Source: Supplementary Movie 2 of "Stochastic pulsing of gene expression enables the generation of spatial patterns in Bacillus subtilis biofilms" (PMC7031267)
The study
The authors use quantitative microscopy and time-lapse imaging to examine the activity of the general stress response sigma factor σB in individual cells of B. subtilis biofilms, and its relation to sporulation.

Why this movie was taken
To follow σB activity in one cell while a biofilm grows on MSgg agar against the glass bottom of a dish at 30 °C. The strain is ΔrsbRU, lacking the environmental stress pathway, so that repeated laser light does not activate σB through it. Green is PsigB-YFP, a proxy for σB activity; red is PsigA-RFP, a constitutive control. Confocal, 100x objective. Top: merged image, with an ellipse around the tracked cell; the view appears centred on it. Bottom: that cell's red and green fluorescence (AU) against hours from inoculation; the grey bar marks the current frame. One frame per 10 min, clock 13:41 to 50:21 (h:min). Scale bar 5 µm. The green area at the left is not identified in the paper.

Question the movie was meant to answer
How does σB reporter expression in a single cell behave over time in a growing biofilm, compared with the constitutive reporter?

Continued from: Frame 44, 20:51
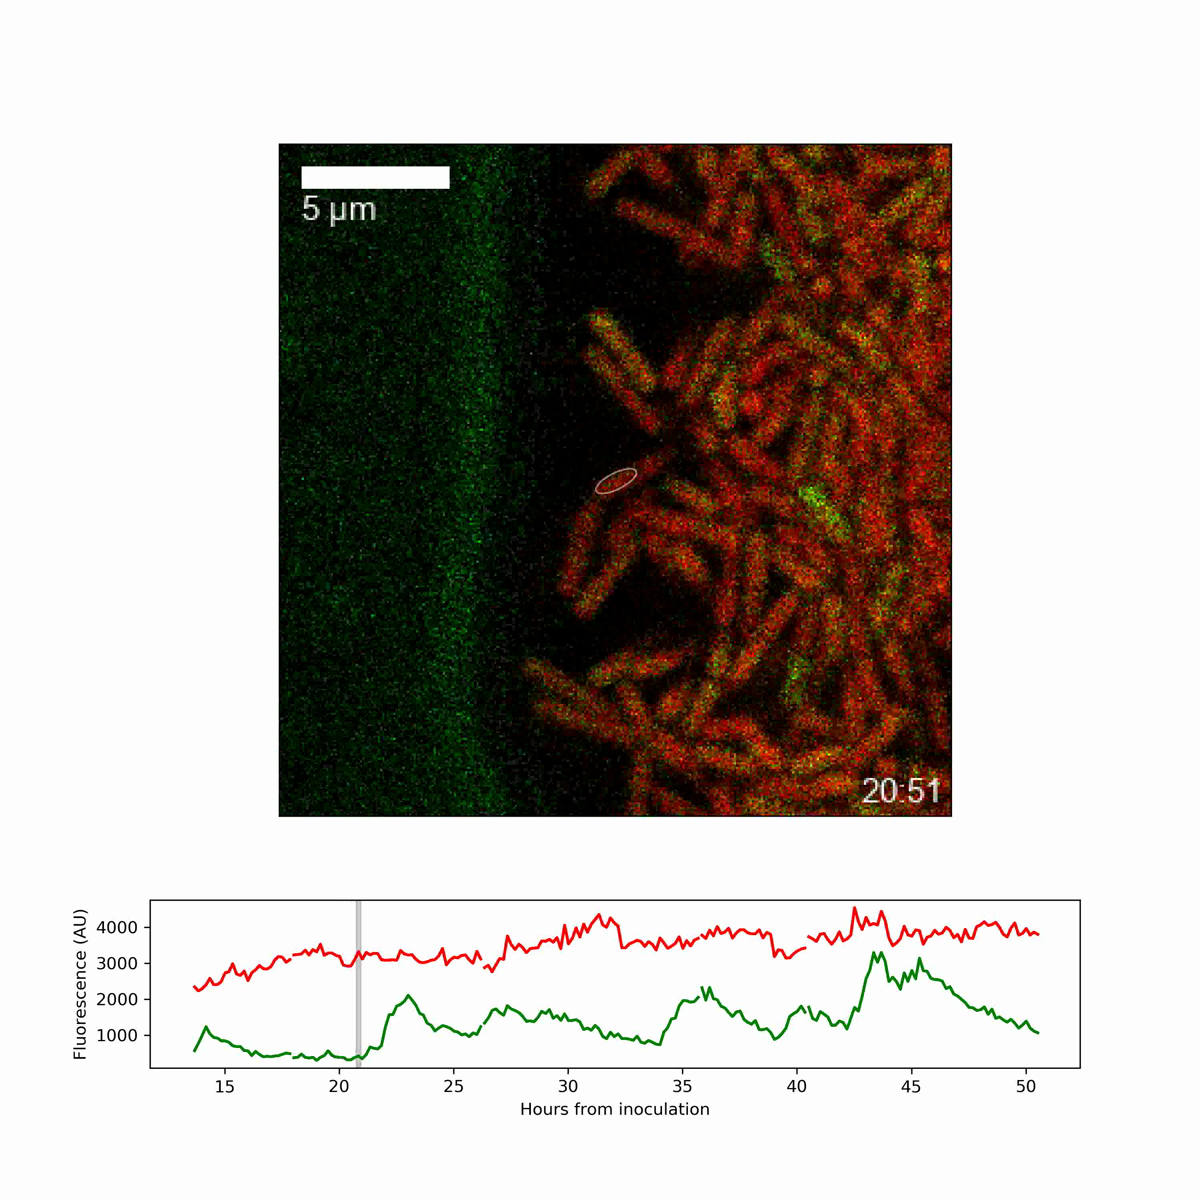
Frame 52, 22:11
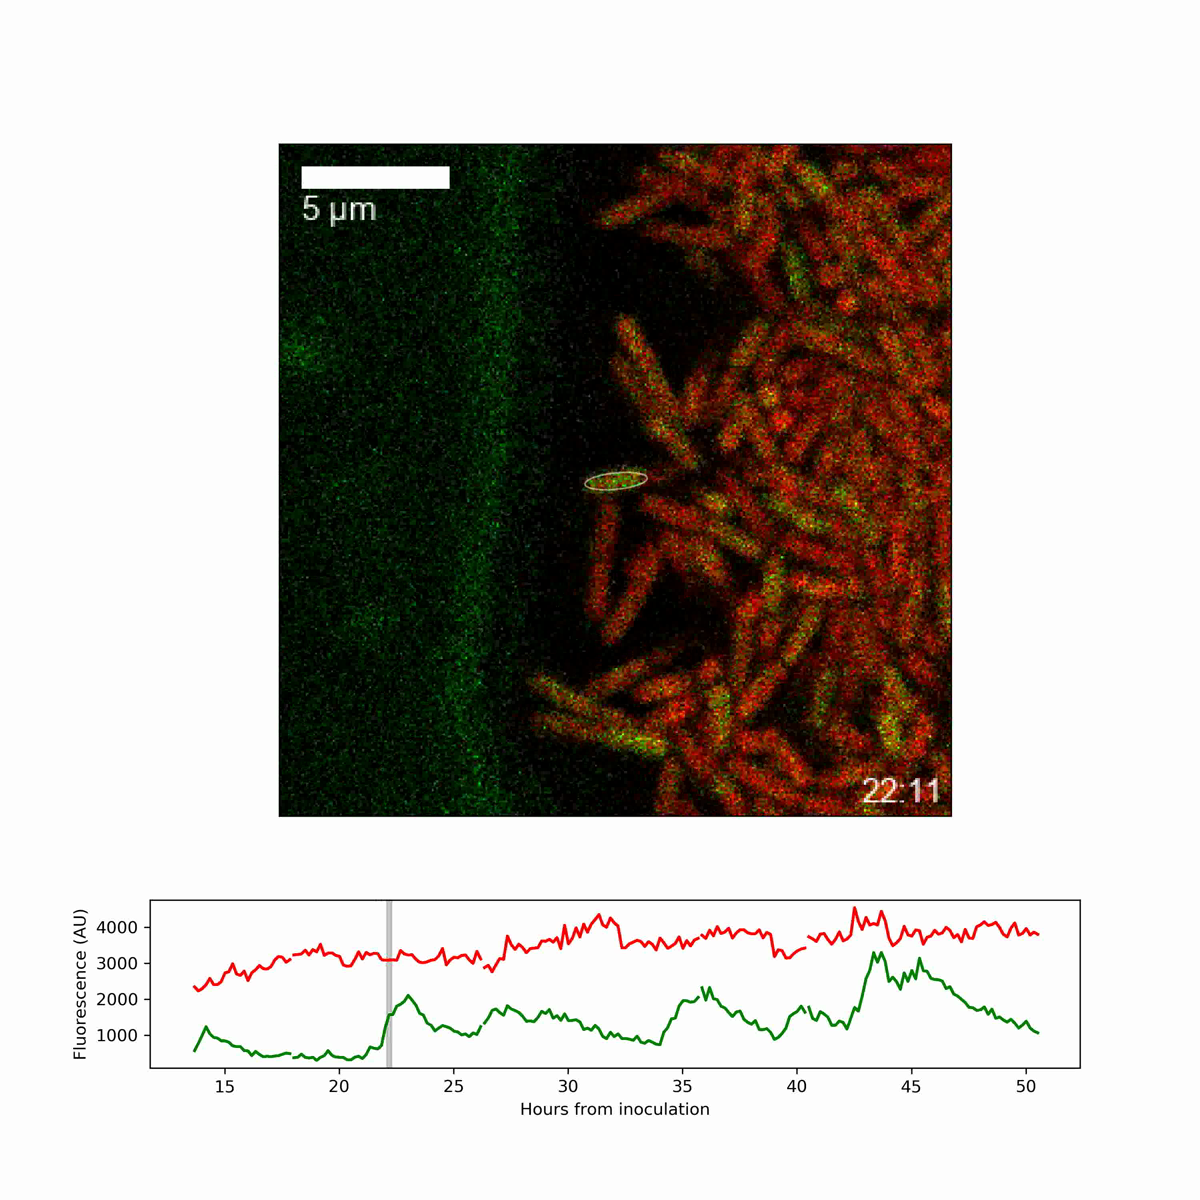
The tracked lineage switches σB on again, about seven hours after its first burst faded, so this cell line pulses repeatedly. PsigB-YFP creeps from about 400 to 700 AU by roughly 21:50, then more than doubles to about 1,550 AU by 22:11. PsigA-RFP stays near 3,100 AU, so the rise is specific to σB. This slow-then-steep onset is what σB's positive feedback on its own operon would give once enough RsbV escapes phosphorylation, though YFP maturation delays the readout.

The cell also lengthens by about 40%, from roughly 1.5 to 2.1 µm, so YFP synthesis must outpace dilution. Growth continuing through the rise argues against σB requiring growth arrest here; a brief energy dip acting through RsbP remains possible.

The adjoining marginal rod stays RFP-dominated, and so does what remains in view of the probable sister, which is dim and sinking out of the focal plane; this favours a cell-intrinsic trigger. Farther along the margin, a rod brightens by 21:21 and stays YFP-positive, while the bright interior rod fades by about 21:30, so pulses remain unsynchronised.

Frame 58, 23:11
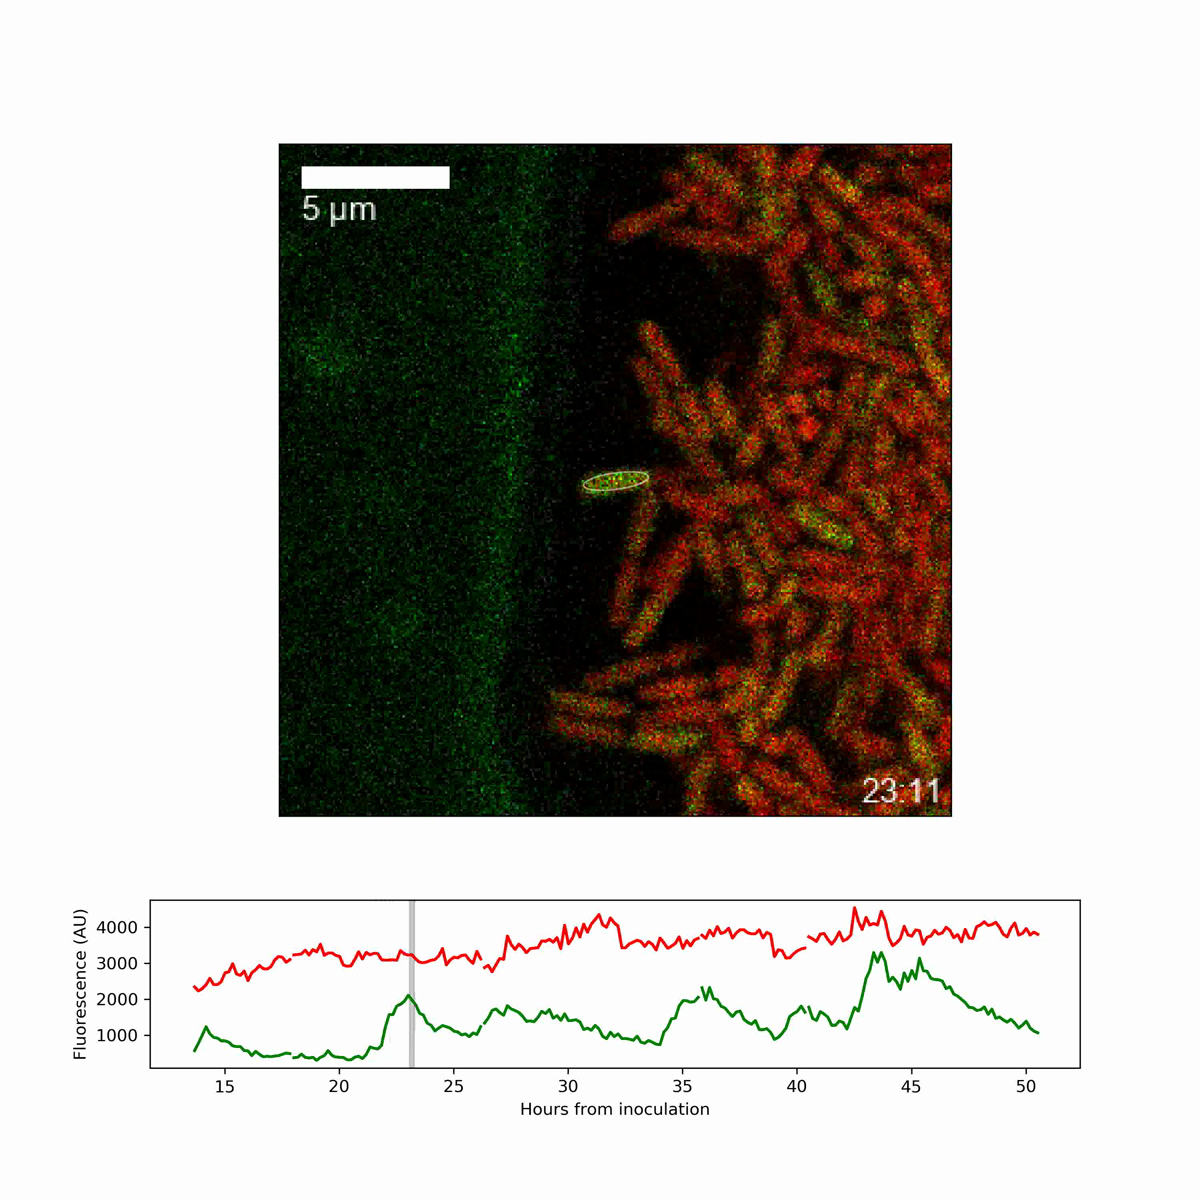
The tracked cell reaches the top of its second σB pulse, and its activation is now being curbed. PsigB-YFP climbs from about 1,550 AU to a peak near 2,100 AU around 23:01, roughly five times the earlier floor, then slips slightly by 23:11. PsigA-RFP stays near 3,100–3,300 AU. The rise is much slower than the jump before 22:11, as expected if RsbW newly made from the σB-activated operon recaptures σB. Promoter activity probably peaked earlier, because maturing, stable YFP lags behind it.

The cell lengthens only about 5%, so weaker dilution helps YFP accumulate, but synthesis or maturation must still supply the increase. Growth may have slowed because of σB or shared nutrient limitation; timing alone cannot separate these. Crowded cells behind probably push it outward, since it shifts about 0.8 µm relative to its neighbours.

The adjoining marginal rod remains RFP-dominated. Meanwhile an interior rod several micrometres away brightens, mainly after 22:41, and the YFP-positive rod farther along the margin dims, so activity stays unsynchronised.

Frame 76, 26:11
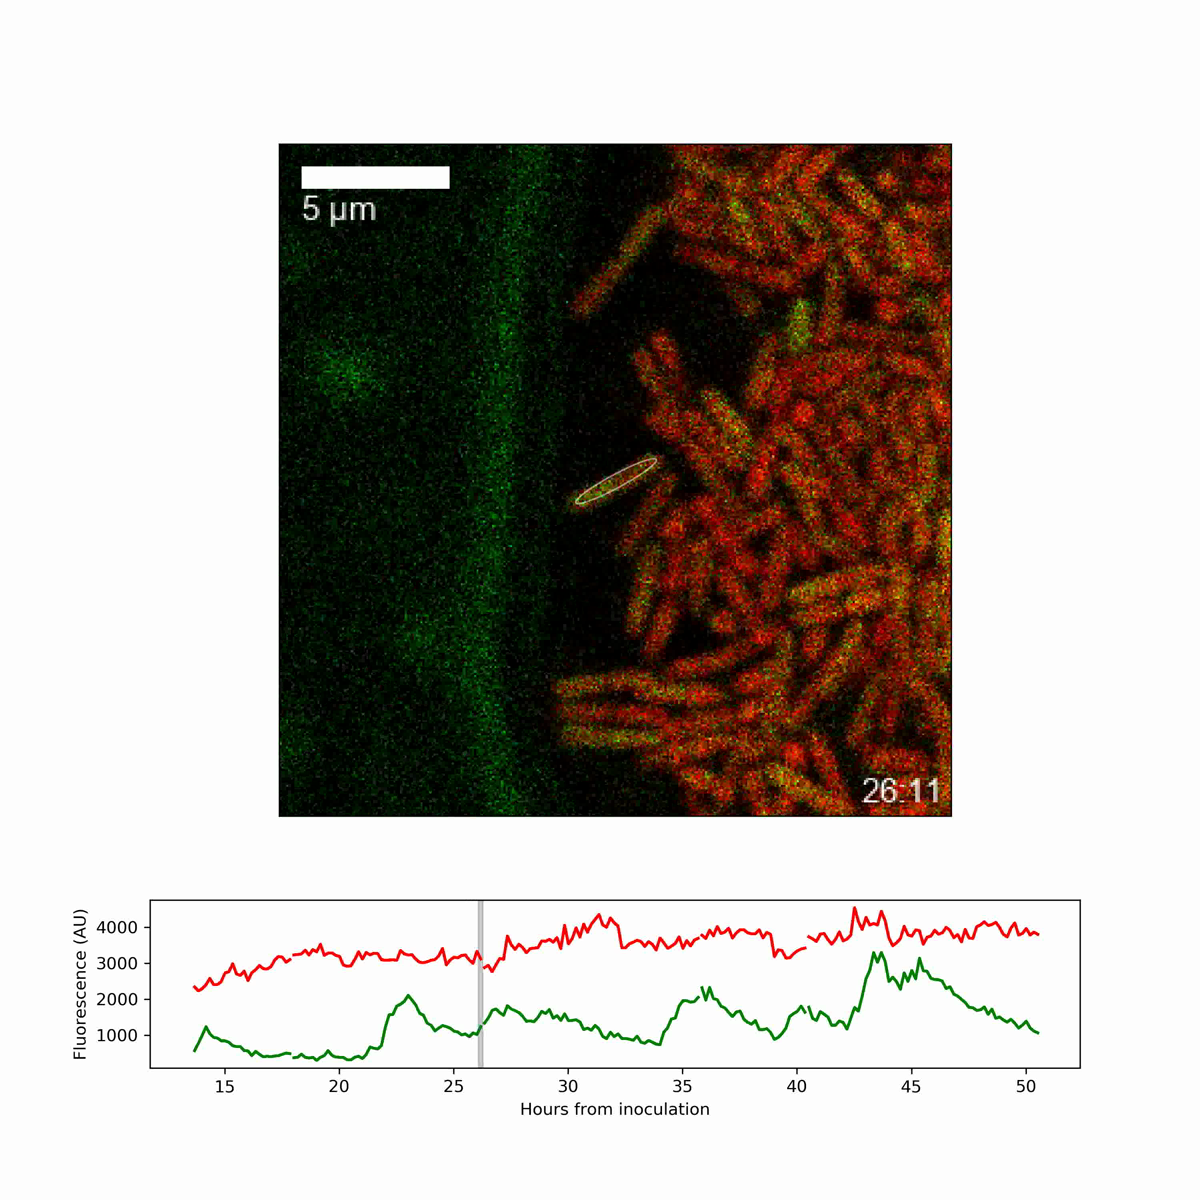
The tracked cell switches its σB program down without losing the ability to grow, so the second burst was also a pulse. PsigB-YFP falls steeply from about 2,000 to 1,150 AU by 24:11, then slowly to about 1,000 AU by 25:41, while PsigA-RFP stays roughly 3,000–3,400 AU. RsbW has probably recaptured most σB. The cell lengthens only about 10–15% during the steep fall, so dilution cannot explain it; YFP may be less stable than assumed earlier, or bleach. By 26:11 the cell is nearly 40% longer, so the growth slowdown near the peak was temporary, which weakens lasting nutrient limitation as its cause.

YFP settles at about twice its earlier floor, suggesting residual σB activity, and rises to about 1,250 AU by 26:11, perhaps reactivation.

The adjoining long marginal rod appears to divide: its outer half becomes YFP-positive by 24:11, then dims, while the inner half stays RFP-dominated. An interior rod peaks around 24:41–25:11. Sister divergence and staggered timing again favour cell-intrinsic triggers.

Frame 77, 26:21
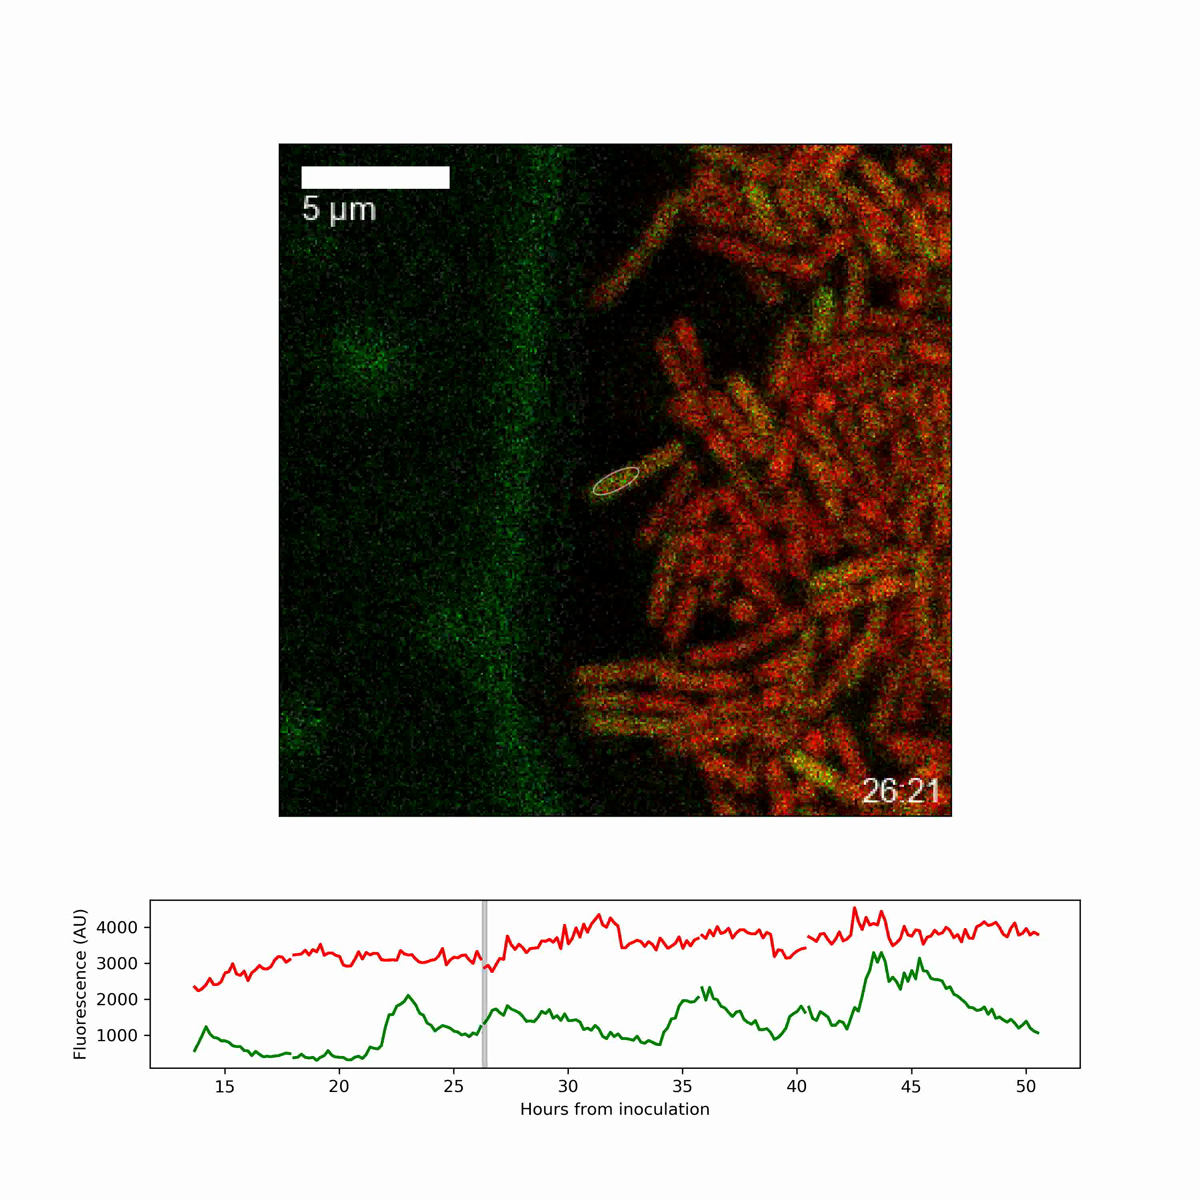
The tracked cell divides while its σB level is climbing again, so division and σB activity are compatible in this lineage. The rod of about 3.1 µm is resolved at 26:21 as two end-to-end rods of roughly 1.5–1.6 µm, and tracking passes to the outer daughter, with a break in both traces. The septum probably formed earlier and only now became distinct.

PsigB-YFP is near 1,300 AU, barely above the mother's last value, while PsigA-RFP steps from about 3,100 to 2,900 AU. This is what near-equal sharing of cytoplasm would give. Both daughters look moderately YFP-positive, so they probably start with similar amounts of σB, RsbV and RsbW. The YFP rise began before the separation, so becoming a separate cell did not trigger it, although an earlier cell-cycle step could have.

The septation inferred at 20:51 has no such break in the trace, which counts against it. Yet the rod has doubled from about 1.5 to 3.1 µm since then, as a full division cycle would require.

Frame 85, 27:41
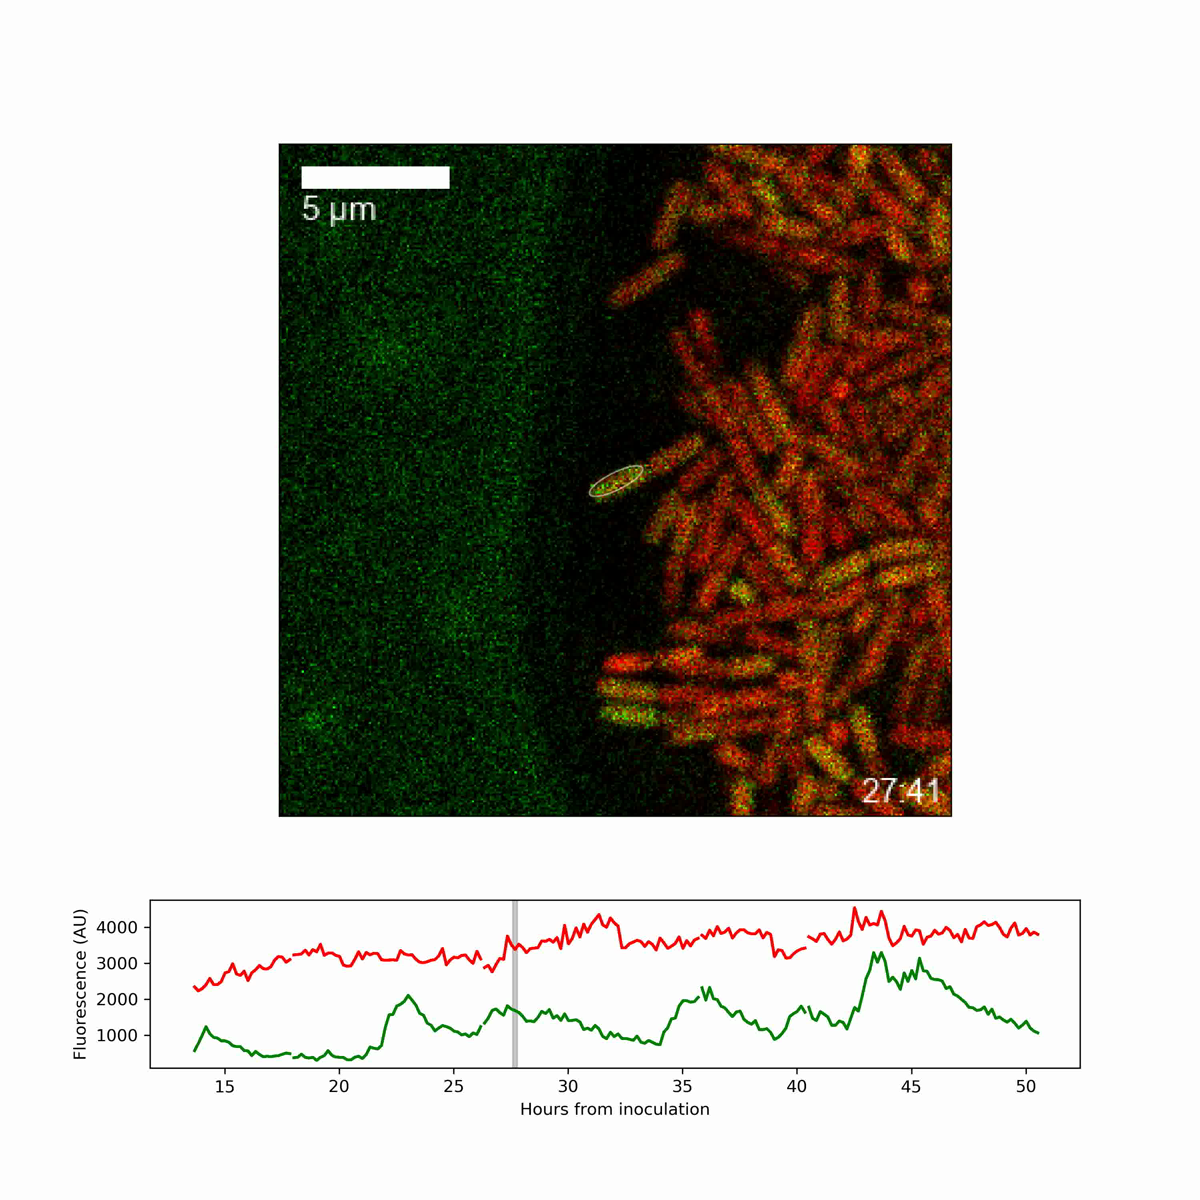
The tracked daughter completes a third, weaker σB rise and then levels off, so this lineage reactivates from a partly induced state rather than from the original floor. PsigB-YFP climbs from about 1,300 to 1,700 AU by roughly 26:50 while PsigA-RFP stays near 2,800–2,900 AU, a σB-specific increase. Afterwards YFP hovers around 1,600–1,800 AU; RFP jumps at about 27:20, when the imaging plane appears to shift, so the small late peak is unreliable. The cell lengthens by a little over a quarter, so level YFP implies continued synthesis or maturation offsetting dilution, probably with RsbW limiting further amplification.

Its sister becomes visibly more RFP-dominated, although both looked similarly YFP-positive at division. Similar inheritance therefore does not fix later σB activity, as expected if chance shifts in the RsbV–RsbW balance are amplified.

Farther along the margin, two outer rods turn more YFP-positive while the rod beside them and those behind stay RFP-dominated. Edge position may favour activation but does not dictate it.

